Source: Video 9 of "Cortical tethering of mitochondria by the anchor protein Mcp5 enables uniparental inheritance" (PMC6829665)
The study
The authors use fluorescence microscopy of mating and meiotic fission yeast (Schizosaccharomyces pombe) to ask how mitochondria from the two parental cells are distributed and inherited, and whether Mcp5, a cortical protein already known to anchor the motor dynein in meiotic prophase, has any part in this.

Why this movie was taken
To look at dynein and mitochondria together in living zygotes during the horsetail stage, when dynein anchored at the cortex powers back-and-forth movement of the spindle pole body and attached nucleus. Strain VA099 carries Mcp5 (not labelled here), dynein heavy chain Dhc1-3xGFP (green) and the mitochondrial inner membrane protein Cox4-RFP (magenta). The white arrowhead marks an anchored dynein spot. Single merged panel; spinning disk confocal, z-stacks with 0.5 µm steps every 30 s; 4 frames, clock in minutes:seconds, 00:00 to 01:30. No scale bar in the frames.

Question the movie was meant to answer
Where do cortical dynein spots lie relative to mitochondria during nuclear oscillations, and does this change over time?

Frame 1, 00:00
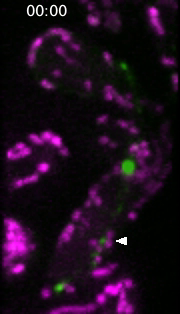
The zygote, formed by two fused fission yeast cells, is in meiotic prophase, when dynein drags the nucleus back and forth so that homologous chromosomes can pair. Telomeres are bundled at the spindle pole body (SPB), and microtubules radiate from it toward both cell ends. In earlier work, dynein bound to these microtubules was captured at the cortex by Mcp5; once anchored, its minus-end-directed pulling reels in the SPB, with the nucleus trailing. The open question is whether these anchoring sites sit beside mitochondria.

Dhc1 is concentrated in one large spot near the bend of the zygote, most likely the SPB, which places it mid-cell between the two parental halves. Fainter Dhc1 extends into both arms, probably dynein along microtubules. The marked anchored spot lies toward the side of the lower arm, flanked by Cox4-labelled mitochondria; another near that arm's tip also adjoins a mitochondrion, while a spot in the upper arm has no mitochondrion directly against it. Mitochondria are fragments and short tubules, many along the cell edge, in both halves. If the frame is a z-projection, neighbours could overlap without touching, and one time point cannot show which way the SPB is moving or whether the pairing persists.

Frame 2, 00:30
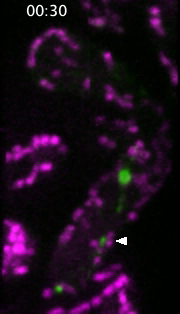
The SPB has started toward the lower arm, as expected if dynein anchored there is winning the pull. The large Dhc1 spot has shifted by about three-quarters of its own width, and a clearer Dhc1 streak runs ahead of it toward the marked site, probably dynein along a leading microtubule bundle.

The marked spot stays in place between the same mitochondria and is slightly brighter, so the pairing lasts at least 30 s while the SPB moves. The spot near the lower tip keeps its mitochondrial neighbours but has lost its short tail and become dimmer, so not every site on the leading side is gaining dynein. Mitochondria along both arms barely shift, so they are not being dragged along with the SPB.

In the upper arm, the Dhc1 spot without an adjoining mitochondrion and the streak running from it have faded almost completely, leaving only faint patches. In earlier work, dynein detached from trailing microtubules under load and accumulated on the leading side, which may explain this. The trailing side is not emptied, however: a short Dhc1 trail just behind the SPB still overlaps a mitochondrial cluster at the bend. Weaker anchoring away from mitochondria, or a microtubule swinging out of focus, could also explain the upper-arm loss, and one spot cannot separate these.

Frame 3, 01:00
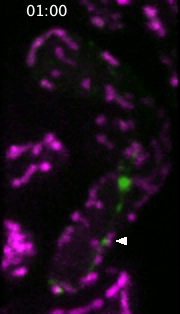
The SPB is still being drawn toward the lower arm, but more slowly: the large Dhc1 spot advances about half its width, less than in the previous interval. The Dhc1 streak ahead of it brightens, most at its far end, which stays put while the SPB approaches. Dhc1 also continues past the marked site along the side of the arm, as it has since 00:00, now as a more even line. This is probably dynein along a microtubule running beside the cortex, an arrangement that would let several anchored motors pull together.

The marked spot remains between the same mitochondria, extending the pairing to 60 s, but it has shifted by about a quarter of its width toward the outer one. Such persistence during SPB movement fits a stable anchor better than a chance encounter, though touching is not proven.

The tip site is less stable. Its Dhc1 spot is weaker, a second, fainter patch has appeared beside it, and a neighbouring mitochondrion has moved over to overlap the main spot. Dynein may be unbinding or redistributing there, or part of the spot may have left focus; either way, a nearby mitochondrion does not guarantee a constant Dhc1 signal.

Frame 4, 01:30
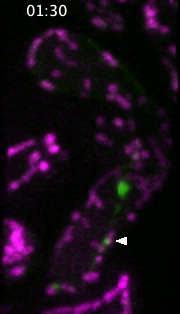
The SPB keeps moving toward the lower arm, so dynein on that side still has the advantage. The large Dhc1 spot again moves by a little less than half its width, nearly as far as in the previous interval, so the pull has not clearly eased even though the Dhc1 streak ahead of it is dimmer.

In the upper arm, a faint Dhc1 line has become visible along the outer edge, past a cortical mitochondrion to a weak dot that was already present at 01:00. Dynein is probably reloading onto a trailing microtubule. In earlier work, microtubules behind the moving nucleus grew toward the opposite end before it turned (PMC1885245). No reversal is seen here, and a microtubule moving into focus would look similar.

The marked spot shifts further toward the cell edge and now overlaps the outer mitochondrion, while the gap to the inner one widens. Its association with mitochondria reaches 90 s, but dynein has moved relative to them instead of staying fixed between them; a change in depth could add to this. At the lower tip, the mitochondrion that overlapped Dhc1 has drawn back and the dimmer Dhc1 lies between two mitochondrial pieces, so association there persists despite rearrangement and loss of signal. Mitochondria at the bend and in a neighbouring cell also change shape or position. This is compatible with anchoring beside mitochondria, but does not show that mitochondria are required or that Mcp5 links them to dynein.

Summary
In this meiotic zygote, cortical dynein appears to draw the SPB toward one cell end. In earlier work, Mcp5 anchored dynein that pulled on microtubules radiating from the SPB, moving the nucleus back and forth, which helps homologous chromosomes pair (PMC1885245). At 00:00 the large Dhc1 spot, most likely the SPB, lies near the zygote's bend, with smaller Dhc1 spots in both arms. By 00:30 it has moved toward the lower arm while the upper-arm spot has almost vanished, consistent with dynein leaving the trailing side, although Dhc1 just behind the SPB persists. The SPB then advances in smaller, nearly equal steps at 01:00 and 01:30, closing in all about 30% of its distance to the marked spot. That spot does not fade and shifts by about half its width, from between two mitochondria onto the outer one. The lower-tip Dhc1 spot dims throughout, to less than half its starting peak brightness, but still adjoins mitochondria. At 01:30 a faint Dhc1 line appears in the upper arm, probably dynein on a trailing microtubule. Mitochondria along both arms mostly hold their places, so they are not simply carried with the SPB. No reversal is seen.

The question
The movie answers the question partly. The marked dynein spot lies against mitochondria in all four frames, so this association lasts at least 90 s while the SPB moves, though the spot shifts from one side of its gap onto the outer mitochondrion. The lower-tip site also adjoins mitochondria throughout, but its Dhc1 fades and its neighbours rearrange. A small Dhc1 patch trailing the SPB overlaps a mitochondrial cluster at the bend in all frames, which may be microtubule-bound dynein crossing it. The upper-arm spot at 00:00 has no mitochondrion directly against it and is almost gone by 00:30. Dynein can therefore stay beside mitochondria, but not every Dhc1 spot does, and adjoining a mitochondrion does not keep its amount constant. One zygote, less than a full oscillation, possible overlap in projection and unlabelled Mcp5 leave contact, frequency and dependence on mitochondria unresolved.

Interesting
1. A small Dhc1 patch at the far end of the streak ahead of the SPB stays nearly still while the SPB approaches it, brightening until 01:00 and then dimming, with the nearest mitochondrion about one SPB width away. It may be another anchor, perhaps without mitochondria. In budding yeast, mitochondria appear to drive assembly of some patches of the Mcp5 relative Num1, while the bud-tip pool appears independent of them (PMC6080947). Confidence is low to moderate; imaging tubulin, Mcp5 and Cox4 together, with faster z-stacks, would test it.

2. Many zygote mitochondria, including the arc at the upper tip, stay in place, while those at the bend, at the lower tip and in a neighbouring cell rearrange. The stable ones may be held at the cortex, which could resist dynein's pull and limit mixing between parental halves. The stability is fairly clear, its cause is not; tracking mitochondria with and without Mcp5, and with one parent's mitochondria labelled, would test this.

3. Between 00:30 and 01:30, Dhc1 at the marked site moves toward the cell edge onto a mitochondrion that stays nearly still across the arm. The motor may slip or reload under load beside the organelle, or a change in depth may produce the overlap. Confidence is low; super-resolution imaging combined with laser cutting of the leading microtubules could distinguish these.

